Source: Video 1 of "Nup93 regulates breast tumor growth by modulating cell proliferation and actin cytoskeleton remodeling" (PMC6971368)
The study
The authors silence NUP93, a component of the nuclear pore complex, in the human triple-negative, claudin-low breast cancer line MDA-MB-231, and examine the actin cytoskeleton, gene expression, migration and tumour growth.

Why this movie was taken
It is a representative recording from the 3D invasion assay. It shows MDA-MB-231 without NUP93 silencing; Video 2 is the NUP93-silenced counterpart. The caption does not say whether these cells received the control (luciferase) siRNA. Cells were stained with a fluorescent Vybrant cell label (red), suspended in a fibrin gel in a microfluidic channel 200 µm thick, incubated for 24 h, then imaged live by confocal microscopy. Single panel: a 3D view in a bounding box with a grid. Scale bar 150 µm. The bar marked Time at lower right is a colour scale for time. There are 21 frames; the caption says 10 h, so about 30 min per frame if evenly spaced. The printed clock (0 to 20 s) appears to count frames, not real time.

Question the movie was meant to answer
Do individual cells change position or shape in the 3D matrix over the recording, and by how much?

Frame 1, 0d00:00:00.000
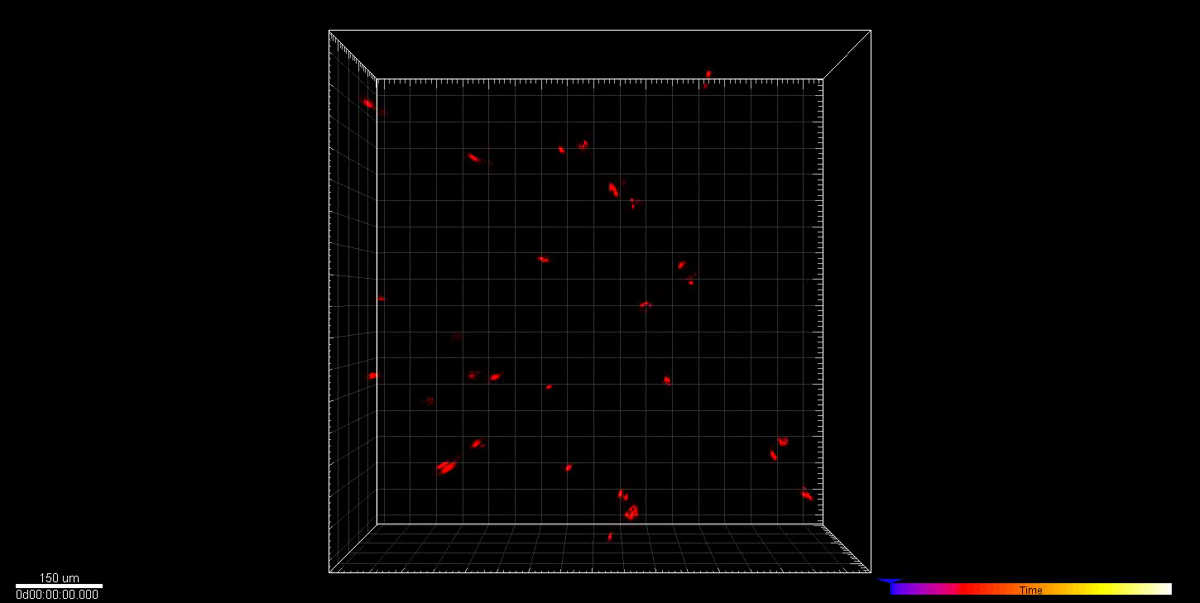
MDA-MB-231 cells that still have NUP93 are dispersed through a fibrin gel, a fibrous mesh like the provisional matrix of a wound or tumour. These claudin-low cells lack E-cadherin and generally invade singly (PMC6875428). In other 3D work, actin-driven protrusions grip fibres through integrins, actomyosin pulls the body and its stiff nucleus forward, and proteases or squeezing open a path. Nup93 is a scaffold component of the nuclear pore, so any influence on motility is probably indirect, through transport or gene expression that sets the state of the actin cytoskeleton. This recording supplies the unsilenced behaviour for comparison: how far cells travel and how much they reshape.

After 24 h in the gel, the cells are sparse and mostly solitary, roughly two dozen bodies, with a few close pairs and one small cluster near the lower edge. Several look elongated, including two parallel streaks at lower left, but toward the edges most long axes point at the centre of the view. Cells oriented by the matrix would not do that; label smeared along the optical axis, or cells extended in depth, would look this way in perspective. Outline length is therefore weak evidence of spreading or polarity, and guidance cannot be read from it. The label is patchy, probably because dye has been internalised, and thin protrusions may go undetected. One frame cannot show movement.

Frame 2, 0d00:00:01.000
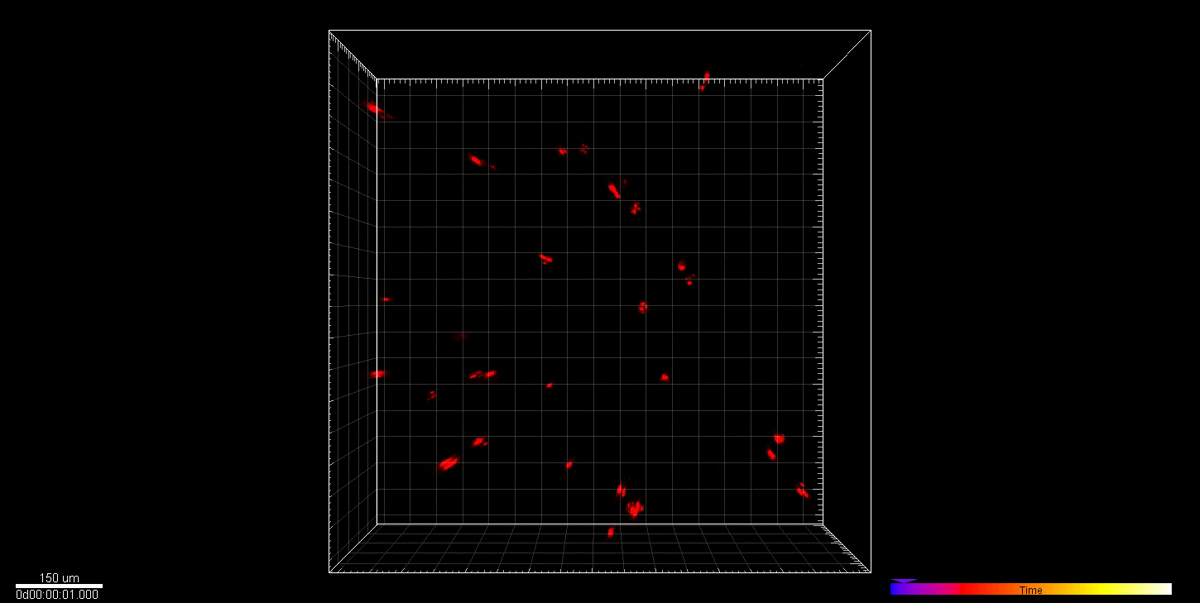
Most cells keep their place in the fibrin over this first interval (about 30 min if evenly spaced), while a few reshape or shift on their own. Nearly all bodies move toward the centre of the view together, by about 7–10 µm at the edges and hardly at all near the middle. Independent crawling would not be so coordinated. The label also brightens by more than a third, so a shift of the sample or focus by roughly 20–25 µm in depth, seen in perspective, is much likelier than contraction of the gel by the cells.

Against that shared shift, the two neighbours left of centre close their gap by roughly 15 µm, and the right-hand cell moves opposite to the drift, so it has probably crawled; the left-hand one now looks longer. A cell near the middle changes from a broad arc to a compact clump, which would fit retraction or turning by actomyosin. Because brightness and depth changed together here, these shape changes are less secure than the displacement. The parallel streaks at lower left keep their arrangement and show no travel beyond the drift.

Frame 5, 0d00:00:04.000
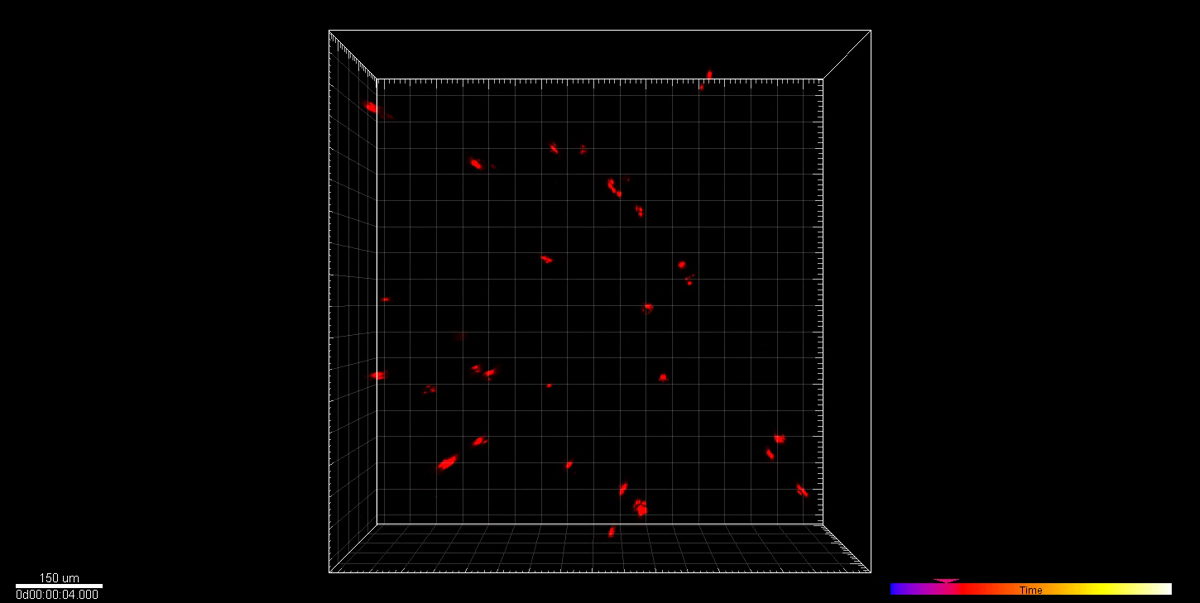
A minority of these NUP93-expressing cells now crawl individually through the fibrin. The shared inward shift has stopped, and many cells hold position, so these moves cannot be drift. The left member of the upper-middle pair advances away from its neighbour by about 15 µm over three intervals (about 1.5 h if evenly spaced). A cell right of centre and the small lower cluster each shift about 10 µm. Their headings differ, still giving no sign of a common cue.

The two neighbours left of centre come together until their signals merge, then separate, with the left one displaced upward. If they truly touched rather than overlapped in depth, they formed no lasting junction, as expected for weakly adhesive claudin-low cells. Cells that stay put also reshape, probably through actomyosin-driven protrusion and retraction.

The parallel streaks at lower left now read as one solid spindle, so they may belong to a single cell with label flanking an unstained nucleus. The spindle still points toward the centre of the view, so much of its apparent length probably lies in depth.

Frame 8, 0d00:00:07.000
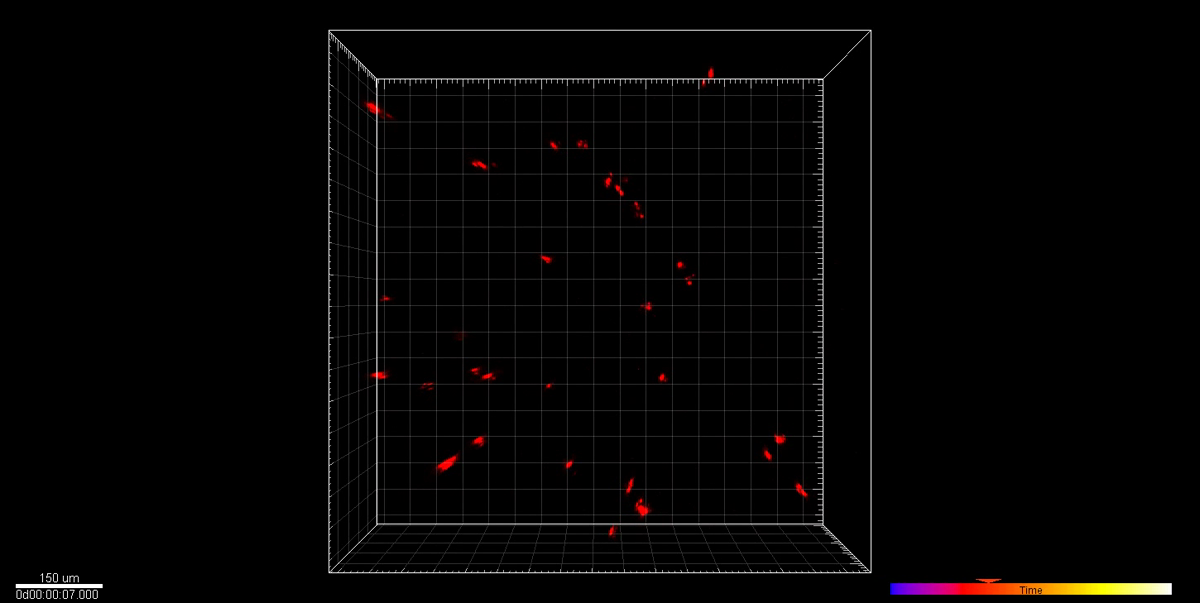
Movement stays confined to a few NUP93-expressing cells, and it is intermittent. The clearest mover is the solitary spindle beside the lower cluster: it shifts about 12 µm, mostly in the first two of three intervals, and becomes slightly longer and thinner. At 30 min per frame, that is roughly 8 µm/h. Such stop-and-go movement would fit repeated cycles of fibre adhesion, traction and rear release, which this label cannot show. In the upper-middle pair, the previously advancing left cell makes little further headway, while its right neighbour moves about 10 µm.

Just to the right of that pair, one curved body resolves into two parts with a widening gap, either neighbours parting or label spreading within a stretching cell; the cell beyond it lengthens too. The lower cluster reshapes without dispersing. The large lower-left spindle holds position, but it lies along the direction in which depth is projected, so it need not be a polarised cell that fails to travel. A cell strongly held by adhesion or matrix, or simply a resting one, would look the same.

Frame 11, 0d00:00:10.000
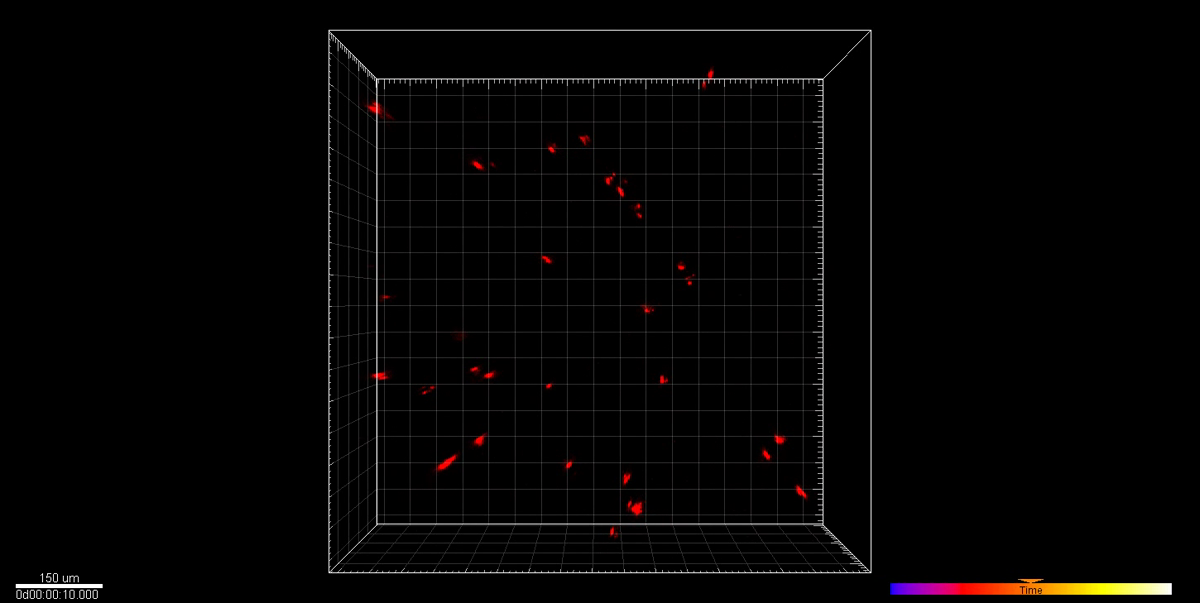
The solitary cell beside the lower cluster keeps crawling, and its shape now suggests how. Its upper end first forks as the spindle shortens, then the body moves up by roughly 13 µm in total, mostly in the second interval, and finishes more compact. The lower end travels about one and a half times as far as the upper one. This fits a branched front testing fibres, followed by myosin-driven retraction of the rear, although uneven label could mimic the fork. At 30 min per frame its speed is about 9 µm/h, little changed from before.

The adjacent cluster shifts about 10 µm sideways without scattering, reversing its earlier heading, while the cell just below it stays put, which argues against drift. The upper-middle neighbours move in opposite directions by roughly 7 and 10 µm, the right one becoming more compact. The two-part body beside them separates no further, leaving its identity unresolved, although its left part puts out a small extension. Most other cells mainly reshape in place, and the large lower-left spindle only narrows, so shape change remains commoner than net travel.

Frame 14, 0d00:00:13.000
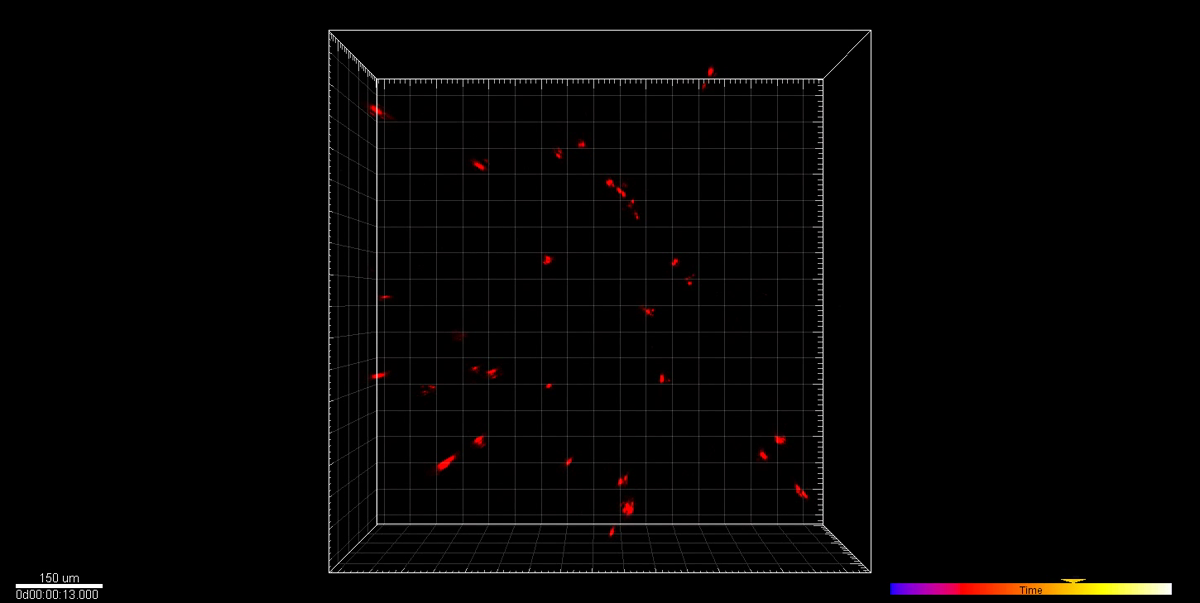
The NUP93-expressing cells keep moving in short, independent bouts, several of which change direction. The upper-middle neighbours now converge, mostly in the last two of three intervals, and their gap narrows from about 58 to 43 µm. Right of centre, one cell rounds up, then elongates and shifts about 10 µm, mainly in the final interval, while its neighbour stays put. This sequence fits contraction followed by renewed protrusion, though actin and myosin are not visible here. In the lower-right pair, the left cell adds about 7 µm to a slow creep in the same direction, while its neighbour holds still.

The lower cluster moves about 13 µm sideways in the first two intervals, then pauses without scattering. The former crawler beside it gives back only about 4 µm of its upward progress but slips about 7 µm in all, partly the same way. The cell below stays still, so drift is unlikely, but the cluster could be pulling local fibrin and its neighbour along.

The central cell changes from elongated to compact in place, whereas the large lower-left spindle keeps its shape and position. Reversals and pauses limit net travel for most movers, though the creeping cell shows that persistence is possible.

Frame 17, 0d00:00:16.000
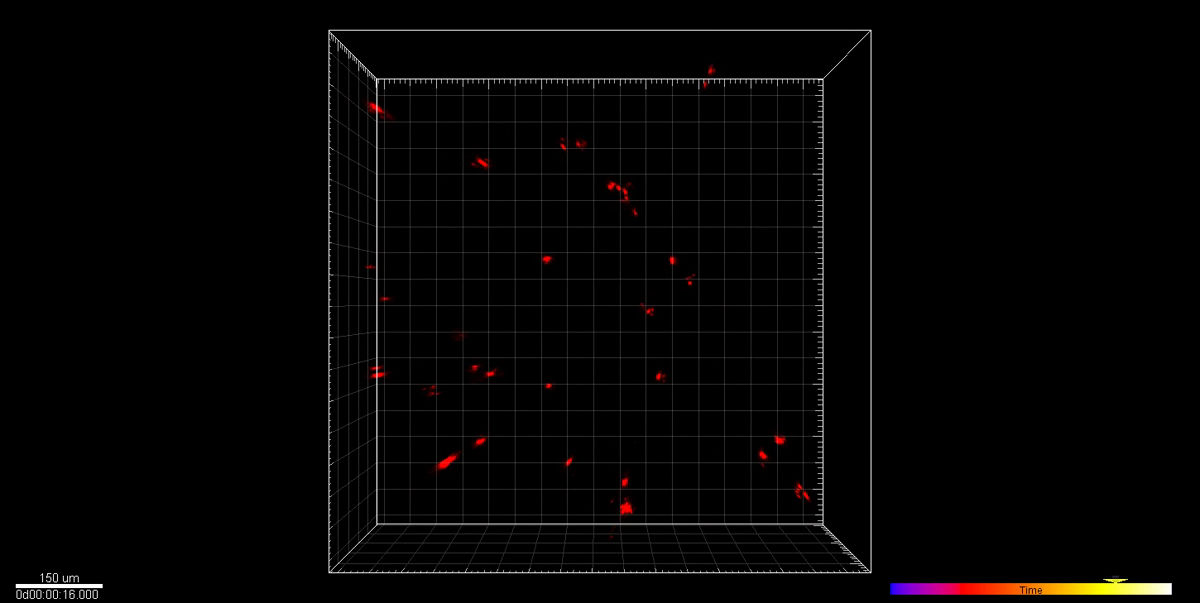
The upper-middle neighbours keep converging, but now the left cell does nearly all the travel. It advances about 16 µm, mostly in the first two intervals, and cuts the gap from about 43 to 30 µm. At 30 min per frame that is roughly 10 µm/h, as fast as any bout so far. Chance, or fibres tensed between the two, could explain the approach; neither can be tested here.

Elsewhere, reshaping without travel dominates. The small cell above the large lower-left spindle splays into several streaks, then draws back into one slim body, and the cell beside the lower cluster stretches and then compacts. Both fit failed protrusion followed by actomyosin retraction. The cluster stays put meanwhile, so it is not visibly pulling its neighbour now.

The two-part curved body first joins through a narrow bridge of label. In the last interval its right part then breaks into two patches: one stays with the left part, and the other turns toward the next cell, whose nearer patch has risen to meet it. Neighbours touching and label shifting within stretched cells both fit, so label patches here cannot be counted as cells. The previously stationary cell below the cluster abruptly fades to faint specks; it may have left the imaged depth, so death cannot be inferred.

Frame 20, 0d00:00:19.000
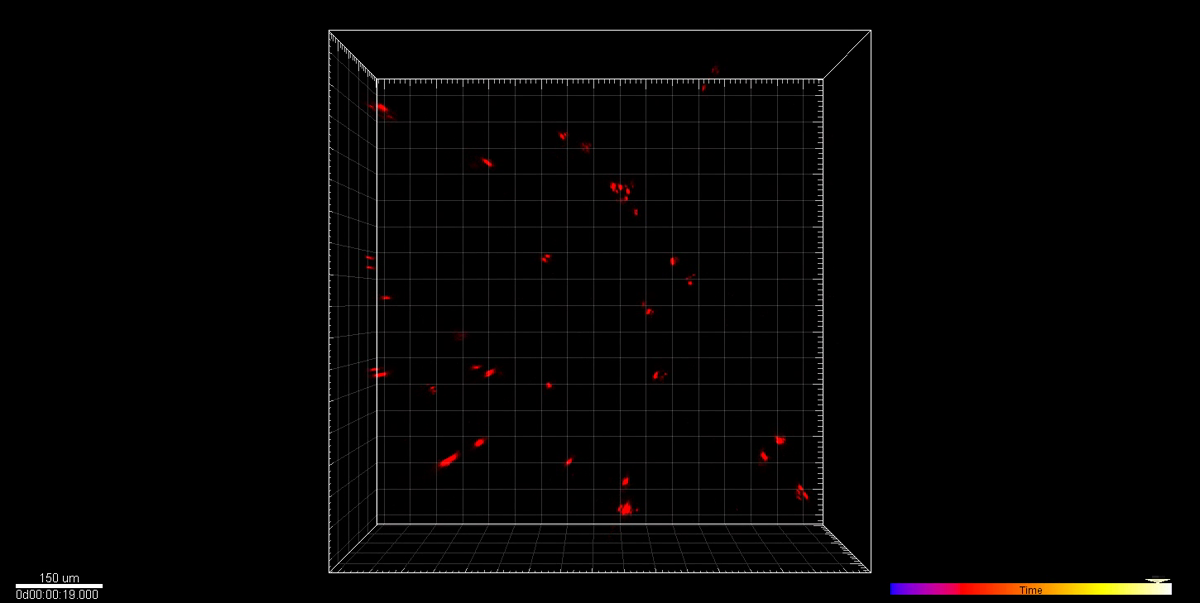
The approach between the upper-middle neighbours proves temporary: they now move apart, mainly in the second of three intervals. The left cell moves up by about 17 µm in three nearly equal steps, with a smaller labelled patch just ahead of or beside its body, perhaps an extension; the right one moves down and away by about 10 µm. Their gap reopens from roughly 30 to 45 µm. Many other cells hold position, so this is independent crawling, at about 12 µm/h for the left cell. It weakens the idea of lasting attraction, or of fibre tension steadily drawing the two together.

The spindle to their left slips back slightly, then advances about 15 µm, netting only about 10 µm. Its long axis points toward the centre of the view, so its agreement with the heading is no evidence of polarity, and part of the shift could be in depth. The central cell's label splits into two touching parts in the last interval; reshaping or uneven dye is likelier than division on this evidence.

The lower cluster and most other cells stay put. Near the end of the recording, these NUP93-expressing cells do move and reshape individually, but in bouts of roughly 10–17 µm, with reversals limiting net invasion for many of the movers.

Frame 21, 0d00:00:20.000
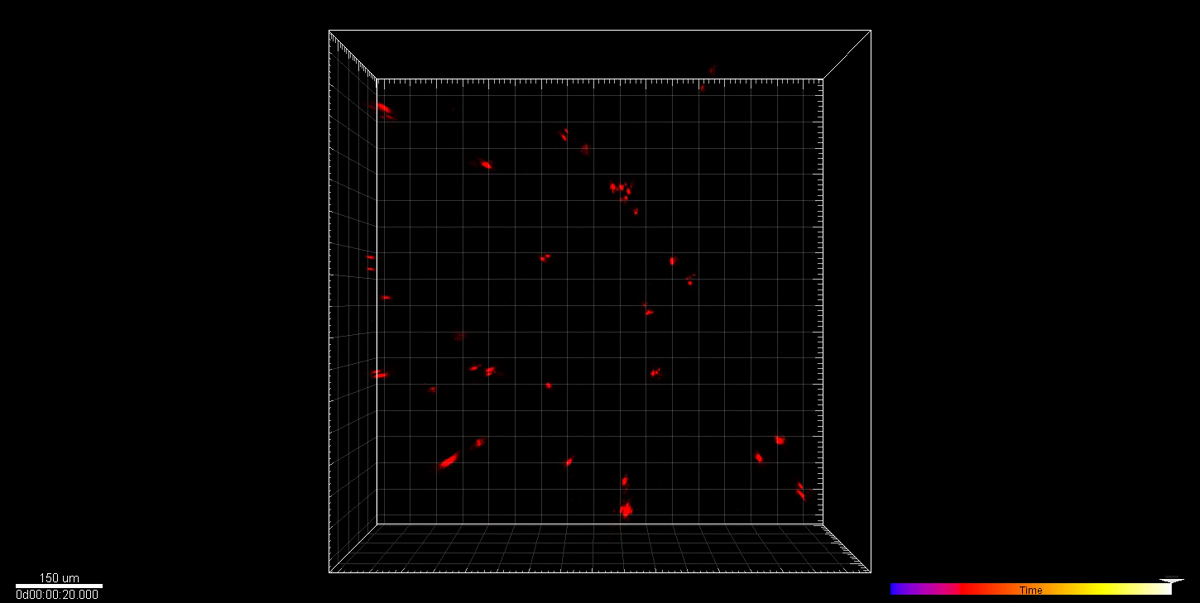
The NUP93-expressing cells end the recording as they spent it: a few step independently while others reshape in place. In the lower-right pair, the left cell moves about 9 µm away from its neighbour, which stays put, so this fits a short crawling bout rather than drift.

Right of the lower centre, one cell's body steps about 6 µm as separate flecks of label behind it draw in. This is consistent with actomyosin retracting a trailing extension, though label moving within the cell could look the same. The left upper-middle neighbour keeps the smaller labelled patch it already carried, now more clearly separated from a longer main body, without clear further travel. The central cell's two parts stay close together, giving no added support for division.

The large lower-left spindle and lower cluster hold position. Thus, over the nominal 10 h, shape change is commoner than net travel. NUP93's contribution cannot be judged without the silenced counterpart.

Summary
MDA-MB-231 cells without NUP93 silencing sit scattered in fibrin, about two dozen bodies, mostly single. In other 3D work, such cells protrude, grip fibres through integrins and pull forward with actomyosin; none of this machinery is labelled here. From clock 0 to 1 s, nearly all the cells shifted inward together as the label brightened, probably a change of sample or focal depth. From 1 s to 20 s (nominally 0.5–10 h), a minority crawled independently, typically 10–17 µm per bout and up to roughly 12 µm/h over 1.5 h. The upper-middle pair separated, converged until about 16 s, then parted. The lower cluster moved one way until about 5 s, reversed between 8 and 13 s, and ended well past its start without scattering. The left cell of the lower-right pair crept away from its stationary neighbour until about 13 s, paused, then stepped about 9 µm at the end. Many others, including the large lower-left spindle, reshaped in place or barely changed.

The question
Yes, individual cells change position and shape, but the movie answers "how much" only partly. Using 4 s as a baseline to avoid early drift, the median body tracked to 20 s ends about 5 µm away, and about a third end more than 15 µm away. The clearest movers end roughly 18–29 µm away: the left upper-middle cell, the lower cluster, the left lower-right cell and the upper-left spindle. That averages about 2–4 µm/h. Frames 4, 10, 16 and 20 s show travel; the central cell and the cell beside the lower cluster show reshaping. Motion in depth is unmeasured and appears as movement toward or away from the centre of the view, so such shifts, especially near the edges, are less secure; the cluster's sideways travel is not explained that way. Patchy dye hides thin protrusions. In Video 2, the silenced counterpart, the same tracking gives a median of about 1 µm, with one of 22 bodies beyond 10 µm, against 10 of 24 here. Cells thus moved more in this unsilenced recording, but one movie per condition cannot establish NUP93's effect; replicates are needed.

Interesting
1. Persistence differs between cells. The left lower-right cell keeps one general heading, with a pause, while the lower cluster and the upper-middle left cell reverse. This could reflect cell-intrinsic states or local fibre structure. Moderately confident in the motion, not the cause. Test: track many cells in 3D with fibrin imaged by reflection or fluorescence.

2. Elongation here is mostly not a readout of polarity. Toward the edges, long axes point at the centre of the view, in this movie and in Video 2, as expected if label is blurred or cells extend in depth. The large lower-left spindle may thus be a stationary cell seen stretched in depth, and the upper-left spindle's travel along its axis is ambiguous. Confident in the pattern, less sure how much is optical. Test: measure the axial blur with beads, and image membrane and nucleus with finer depth steps before scoring shape.

3. Label often splits into paired patches, as in the lower-right edge cell, the left-edge cell from 15 s and the central cell by 19 s. At the left edge, a new streak flashes up at 11 s, returns from 15 s and is joined by a second by 18 s, fitting a cell crossing the limit of the imaged volume. Dye flanking a nucleus, reshaping or division are also possible. Low confidence in any one. Test: nuclear and membrane reporters with finer time and depth sampling.

